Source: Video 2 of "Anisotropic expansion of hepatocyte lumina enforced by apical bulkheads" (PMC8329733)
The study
The authors isolate Dlk1+ hepatoblasts (liver progenitor cells) from embryonic mouse livers, let them differentiate into hepatocytes in culture, and ask how the cells make and shape their apical lumina, the bile canaliculi, which lie between neighbouring hepatocytes.

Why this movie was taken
It is part of the basic description of lumen formation in culture; no siRNA treatment is mentioned for it. The same field is shown twice: brightfield on the left, LifeAct-EGFP on the right (green, reports F-actin, which is enriched at the apical surface in these cells). Live imaging on an epifluorescence microscope with a 20× objective began on day 3 of culture. Images were taken every 10 min; the movie covers a 42 h window, played at 12,000× normal speed. The file has 378 frames, of which about 252 are distinct, so some frames are repeats. No clock is printed. Scale bar 10 µm.

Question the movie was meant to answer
Where and when do actin-rich apical lumina appear at a differentiating hepatoblast's contacts with its neighbours, and how do their number, shape and size change over time?

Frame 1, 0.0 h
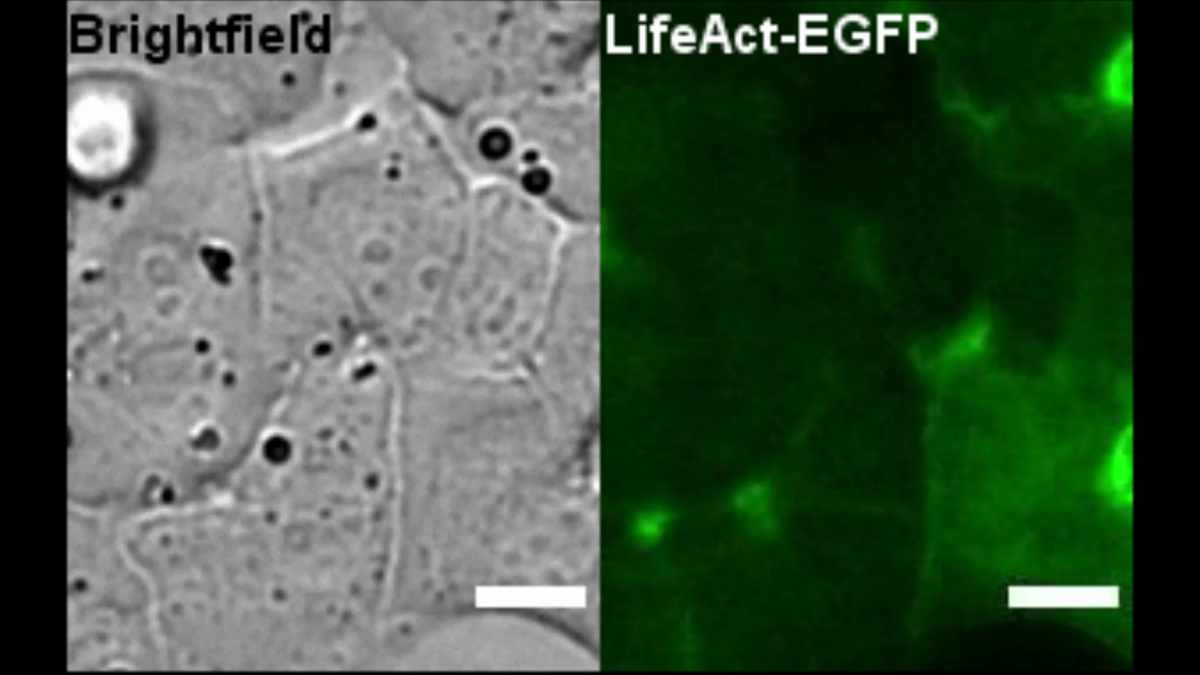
These are differentiating hepatoblasts in a flat, confluent sheet, each polygonal cell pressed against several neighbours. Hepatocytes polarise differently from most epithelia: instead of one apical surface facing a common cavity, a hepatocyte makes apical patches within its lateral contacts. In liver, two neighbours each contribute membrane to a shared lumen, tight junctions seal its edges, and transporters secrete bile into it. An actin cortex with microvilli supports that membrane, so concentrated LifeAct at a contact is a good, though indirect, sign of apical identity. The movie tests where such sites arise, and whether they then elongate, merge, round up or disappear.

At the start, the sheet has already formed its contacts, but apical actin is sparse and local. Most borders carry only faint F-actin, while an elongated patch several micrometres long sits where cells meet near the centre, and two smaller foci lie on contacts of the cell below and to its left. These are probably early lumina, but brightfield shows no clearly open canaliculus there, so they could also be actin-rich junctions. Stronger signal at the far edge suggests that other sites are more advanced. The diffusely brighter cell probably expresses more reporter, so brightness cannot be compared directly between cells.

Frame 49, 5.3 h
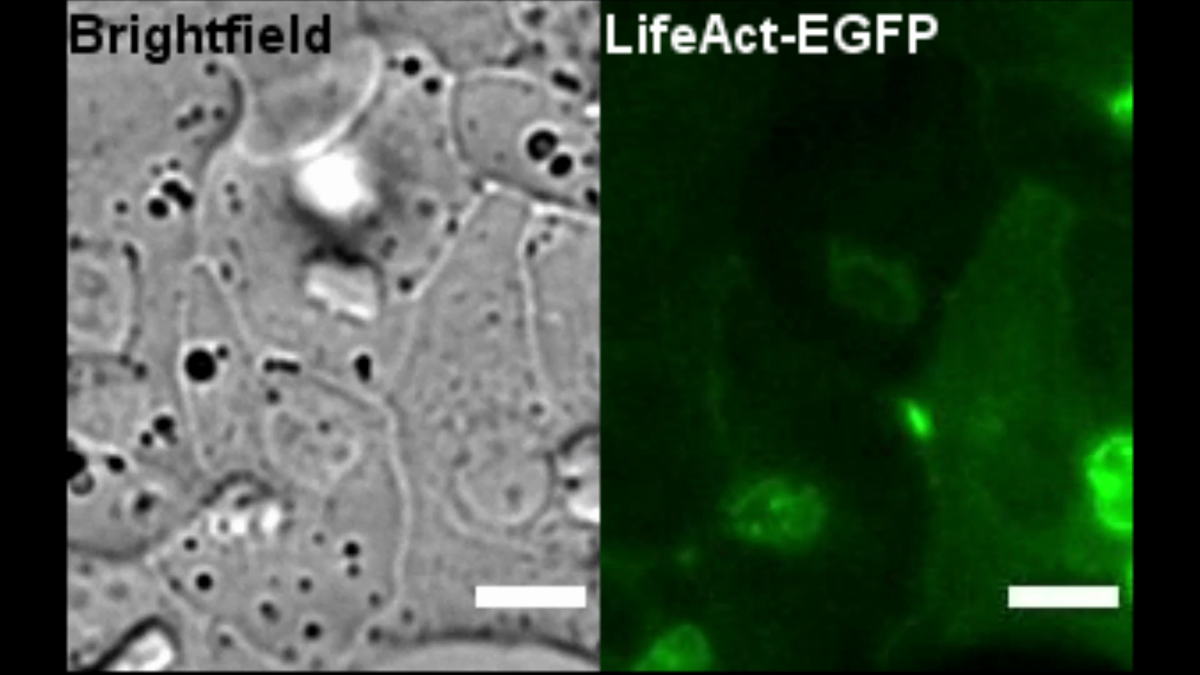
The hepatoblasts are now opening apical lumina. The right-hand of the two lower-left foci is an actin ring around a small refractile space by 0.3 h. It collapses towards its companion at 0.7 h, with a separate refractile droplet nearby, refills by 1.0 h, then spreads into a speckled patch about 9 µm long. So the first opening is reversible. A barely detectable patch in the upper central cell slowly became a ring of similar length. Both match refractile spaces in brightfield, as expected if apical membrane is delivered and ions and water enter a sealed space within an actin cortex. No border clearly crosses the upper one, so it could lie inside one cell. The bright round body nearby has no matching actin ring, changes shape and wanders across the sheet, so it is probably a loose, motile cell.

The lower-left companion focus faded; whether it merged is unclear. The central patch dispersed by 0.6 h as the brighter cell's upper border advanced past it, so it was probably actin at that moving edge. A compact focus appeared at 0.7-1.0 h, 4-6 µm inside the brighter cell's outline, and reached its border by about 3-3.5 h. It was either carried to the contact or sat where the cells overlap. Another actin-rich site appeared at the lower edge late, as neighbouring cells changed shape.

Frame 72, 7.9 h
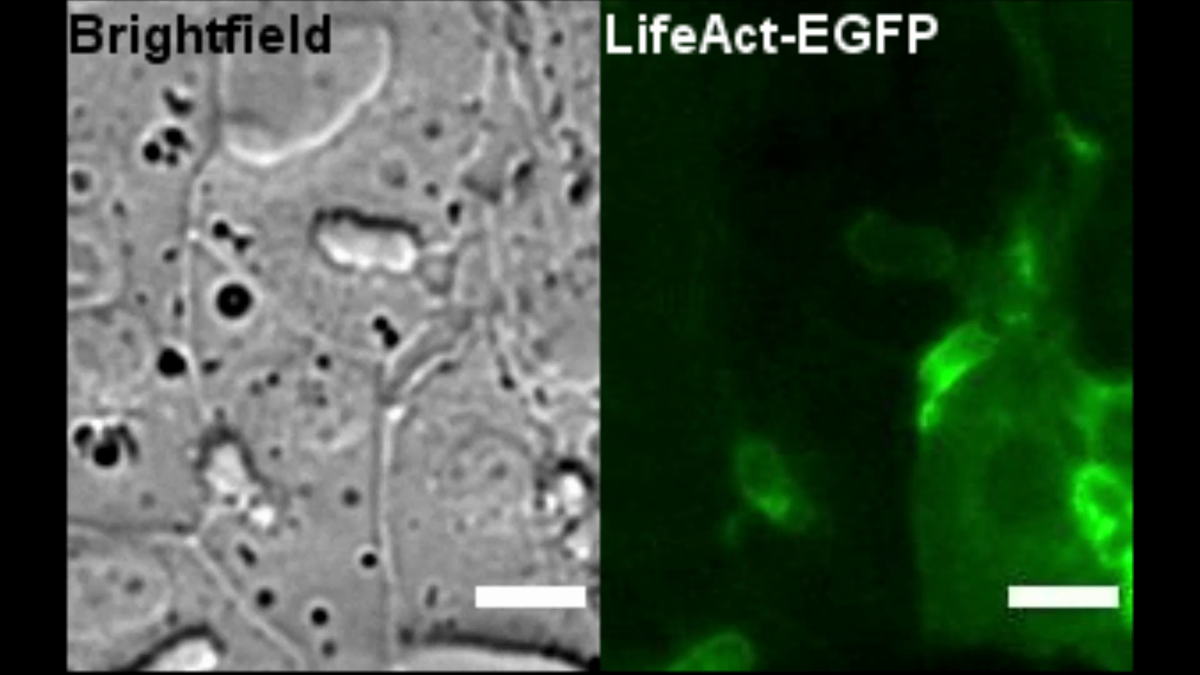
The sheet is remodelling its contacts while established lumina persist. From 6.7 h, an actin-rich, ragged-edged process enters from the upper right and changes shape between frames, as the brighter reporter cell loses its tapered upper end. By 7.9 h brightfield shows several new, closely spaced borders there. This is probably a motile neighbour wedging between hepatoblasts, with branched actin driving its edge, so strong LifeAct here need not mean apical membrane.

The compact central focus barely changes until 7.5 h, then is joined within about 25 min by a broad actin band. The band matches a narrow strip between two borders, without a clear refractile space, so a protrusion or stressed junction fits better than sudden lumen expansion.

The upper lumen's refractile space lengthens from about 6.5 to 9.5 µm, though its actin outline grows little. The lower-left speckled patch condenses into a narrower, more upright ring, perhaps as separate pockets coalesce or surrounding cells squeeze it.

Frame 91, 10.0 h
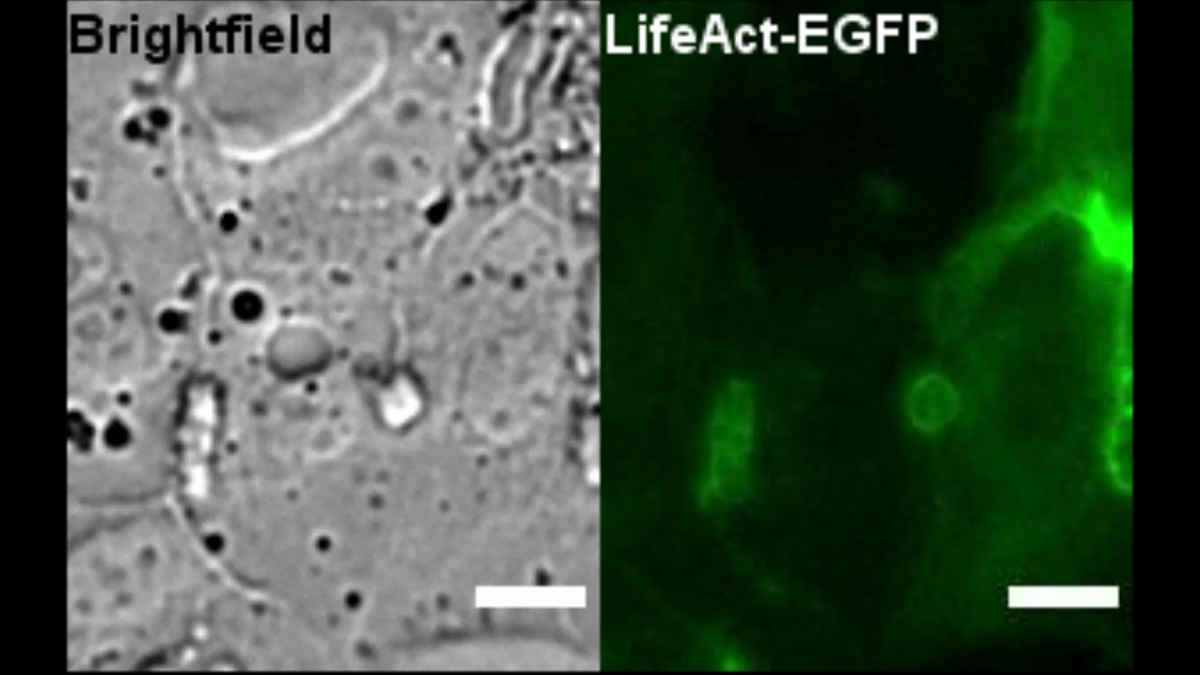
Lumen number is turning over: one apical lumen collapses while another opens. The upper lumen shortens and rounds up by 8.9 h. Within the next 10 min it breaks into two refractile spheres about 3 µm across with smaller ones between them, and its actin ring shrinks to a fragment. The spheres dwindle into several smaller ones and are gone by 9.7 h, leaving a faint actin spot. A failed seal should simply have let the fluid drain, so rounding into spheres fits better with the apical membrane pinching into vesicles inside the cell, perhaps as its cortex contracted. With no border seen across it, this may have been an intracellular apical compartment all along.

The compact focus on the central contact now proves to be a lumen precursor. It hollows into a small ring by 8.9 h and reaches about 5 µm by 10.0 h, around a bright space. Its near-circular outline suggests fluid pressure acting evenly on the cortex. The adjoining actin band breaks up, flares at 8.6 h and vanishes, supporting a transient protrusion.

The lower-left lumen instead straightens into a tube about 12 µm long and 4 µm wide. Dark bars cross its refractile space, perhaps membrane folds that restrain widening. A smooth round body beside a nearby nucleus lacks a clear actin ring, so it is probably a vacuole.

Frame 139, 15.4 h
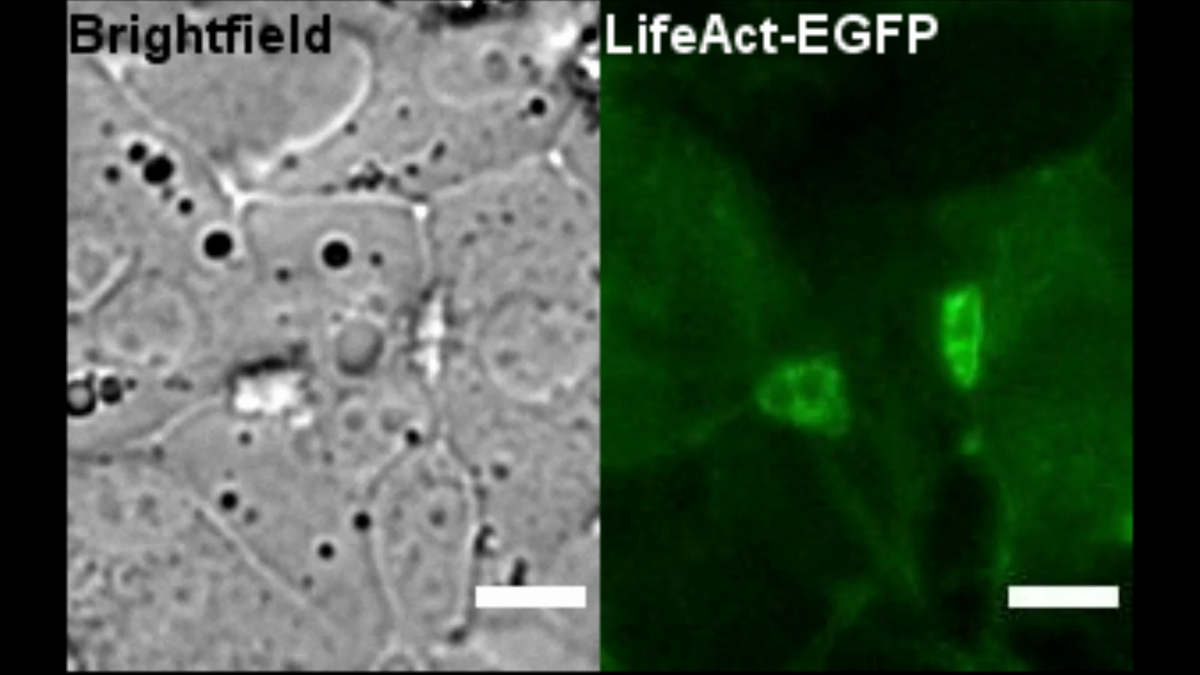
The central lumen is changing from a sphere into a tube along the contact it occupies. Its round actin ring, about 5 µm across, narrows by 10.9 h and stretches to roughly 9 µm by 12.7 h. Width then stays near 4 µm, so growth is directed along the border now visible above and below it. Uniform pressure alone would favour rounding; something must hold the two cells' apical membranes together. Actin bars crossing the lumen at 14.5 and 15.4 h could be such links, though overlapping folds would look similar.

The lower-left lumen swings sideways by 12.7 h as its contacts rearrange, then becomes a compact, partitioned pocket about 8 µm wide. Apical shape thus remains remodelable.

The bright intruding process is gone by 10.9 h; two rounded actin bodies remain briefly, probably blebs, and straight borders reform. By 15.4 h a small reporter-dark cell separates neighbours below the central lumen, perhaps having squeezed into the sheet.

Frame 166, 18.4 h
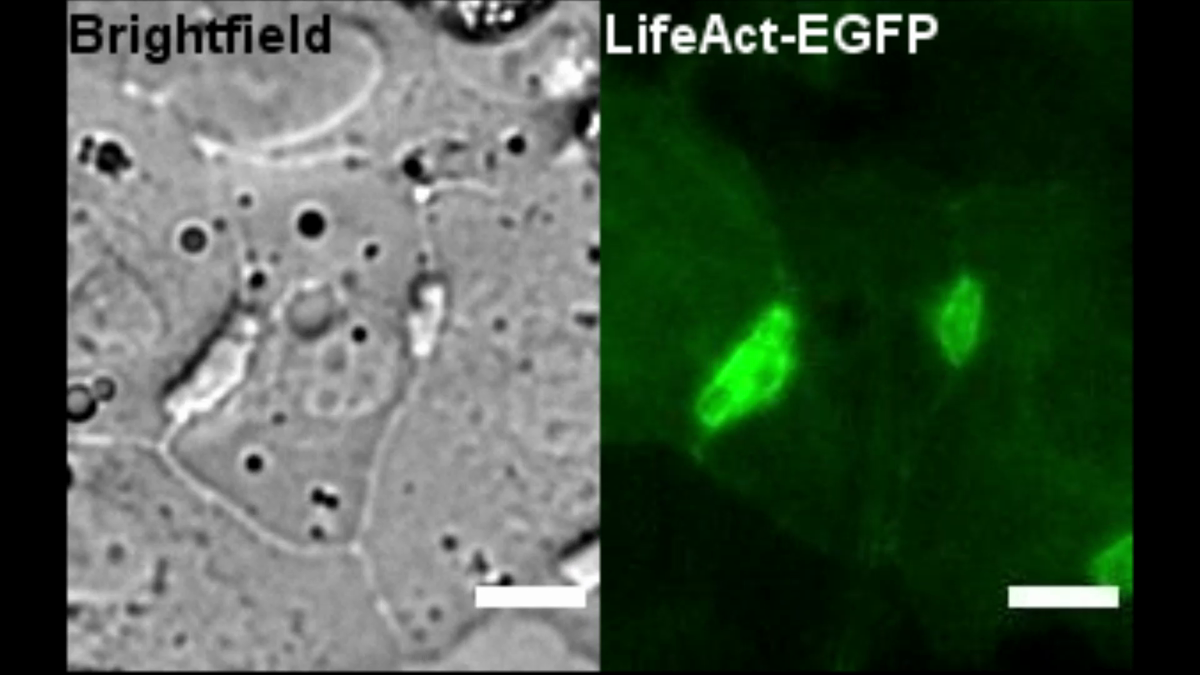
The hepatoblast between the two lumina now shows hepatocyte-type polarity clearly: its nucleus lies between two separate apical surfaces, each shared with a different neighbour. The lower-left lumen changes most. From a faint, compact ring about 8 µm across, it brightens from about 16 h, then tilts into line with its contact and reaches roughly 13-14 µm by 18.4 h, about 5 µm wide. Its lower end sits near a three-cell junction. Probably the reshaping contact draws the lumen out while cortical actin is added, although focus could alter brightness. Actin strands still partition it, so lengthening does not require a smooth cavity.

The reporter-dark cell travels along the contact that holds the central lumen. Its body lies below the lumen until 15.9 h; at 16.0 h it is above it, trailing a thin tail, and its outline passes beside the lumen. It then flattens along the upper border and has left to the right by 16.6 h. It is probably a small motile cell crawling through or under the sheet. The direct border re-forms behind it and the lumen stays refractile and actin-lined, so its seal probably withstands being passed at close range. The lumen's actin dims by almost half at 16.3-16.6 h, just after the passage, then recovers by about 17.3 h. It shortens slightly, to about 8.5 µm.

Another actin-rich refractile site appears at the far lower edge, perhaps carried into view.

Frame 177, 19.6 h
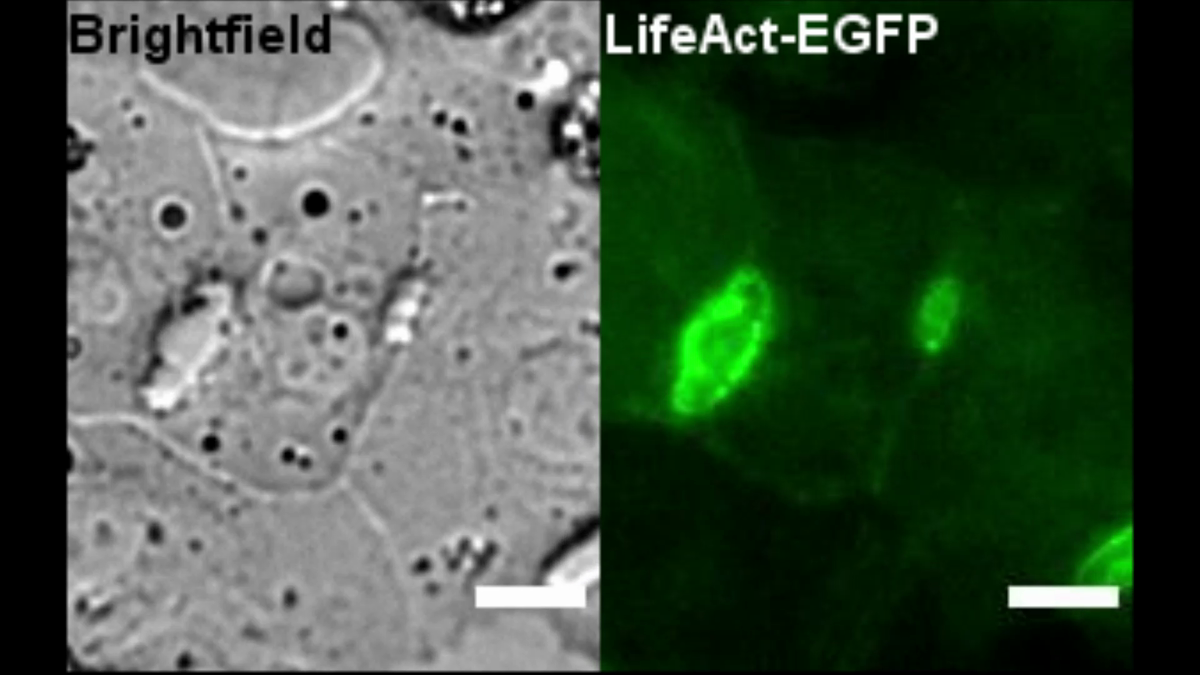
The lower-left lumen is now widening rather than lengthening, and its interior is becoming less divided. Through 18.8 h it is still narrow and crossed by actin strands. One pocket then enlarges on its inner side, and between 19.2 and 19.4 h the whole outline broadens to about 7 µm, with its length still near 14 µm. By 19.6 h a beaded actin rim surrounds one larger, dimmer centre. Fluid pressure could spread the apical membranes as linking folds yield. Another possibility is that the lumen tilted or focus shifted, since brightfield texture changes at both lumina at 19.4 h.

The hepatoblast between the lumina also shortens: its lower three-cell vertex moves up by about 5 µm and its angular base rounds. Shortening contacts might help the lumen bulge sideways. The central lumen does not join in, shrinking slightly to about 7-8 µm while staying narrow, so each lumen seems to be governed by its own contact.

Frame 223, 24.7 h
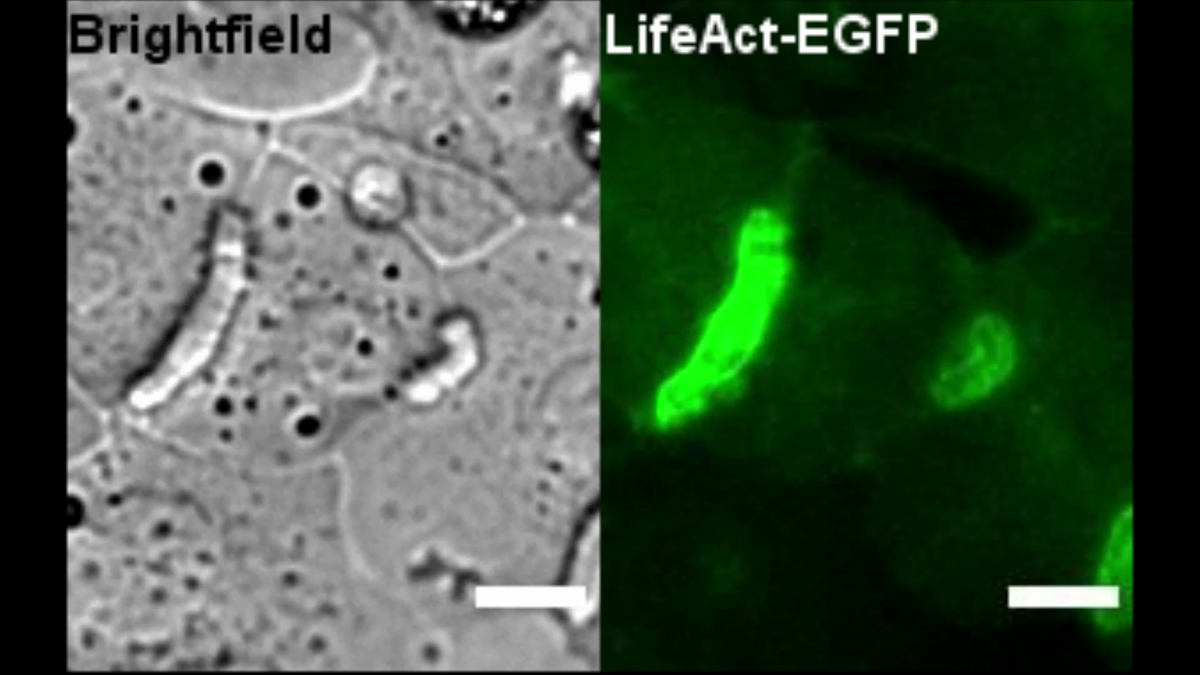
The lower-left lumen has converted from a broad, lobed pocket into a smoother, canaliculus-like tube, so the widening at 19.6 h was temporary. It stays ragged and about 6-7 µm wide through 22.2 h, then narrows as it lengthens, reaching roughly 21 µm by 24.7 h at about 4 µm wide. Its projected area changes little after 22.2 h, so much of this late lengthening could be existing lumen redrawn along the contact, perhaps by cortical tension. Its actin signal becomes dense and continuous, consistent with a reinforced cortex, though a narrower lumen also stacks more actin in each line of sight.

The central lumen extends to about 12 µm by 23.8 h, then bends into a shorter, broader hook. Meanwhile a reporter-dark cell wedges in from the upper right, and the contact holding this lumen shortens from both ends. The lumen has probably buckled under that compression, yet it stays refractile and actin-lined. The vacuole beside the nucleus disappears, without visible fusion to either lumen.

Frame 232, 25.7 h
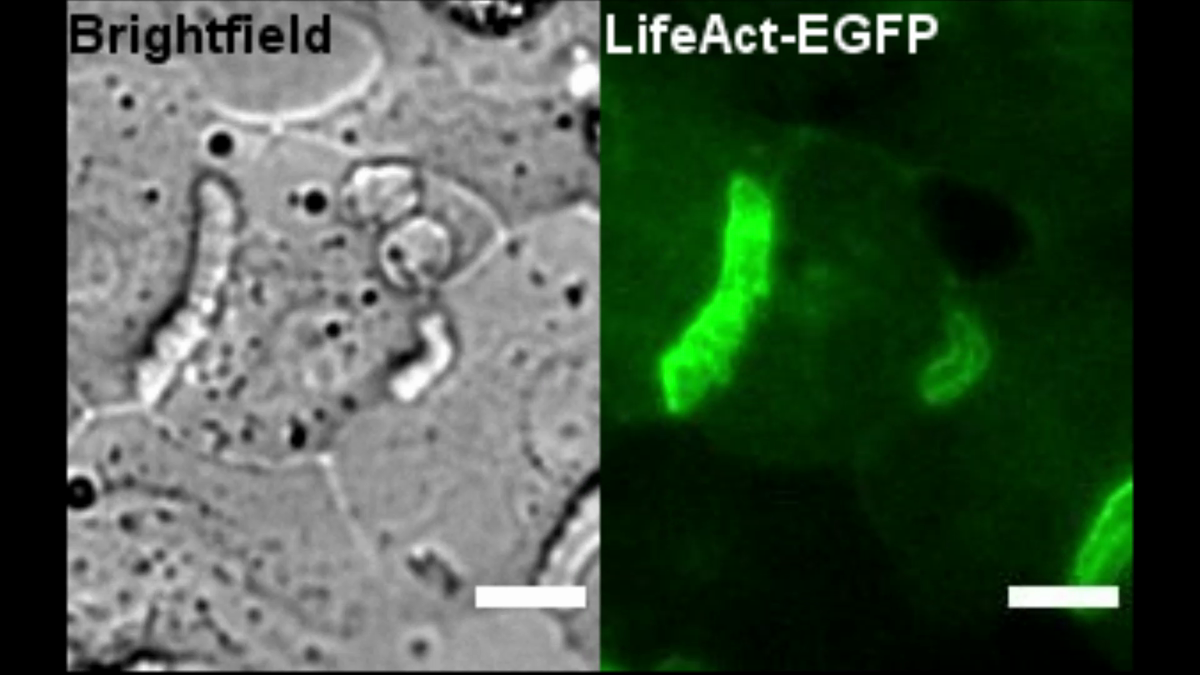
The long lower-left lumen keeps its tubular form while its wall stays locally labile. Its length stays about 21-22 µm, but from 25.0 h small actin-rimmed bulges appear on the side facing the middle hepatoblast. By 25.4 h the most obvious bulge lies near the lower end, with small granules beside it in brightfield. By 25.6 h the outline is smoother, then it turns ragged and crossbarred again at 25.7 h. Local cortical weakness could let fluid push membrane outward until actin restrains it; vesicle traffic at this surface is another possibility.

The reporter-dark cell withdraws its tapered end and becomes compact, letting the middle hepatoblast take over contact with the neighbour above, where a faint actin border forms. Two reporter-negative spheres swell at the retreating edge, the second from 25.4 h. They are probably blebs or vacuoles of that cell, not new lumina.

The central lumen stays hooked, so retreat of that tapered end does not straighten it. The cell's lower part still abuts the contact, so compression may persist.

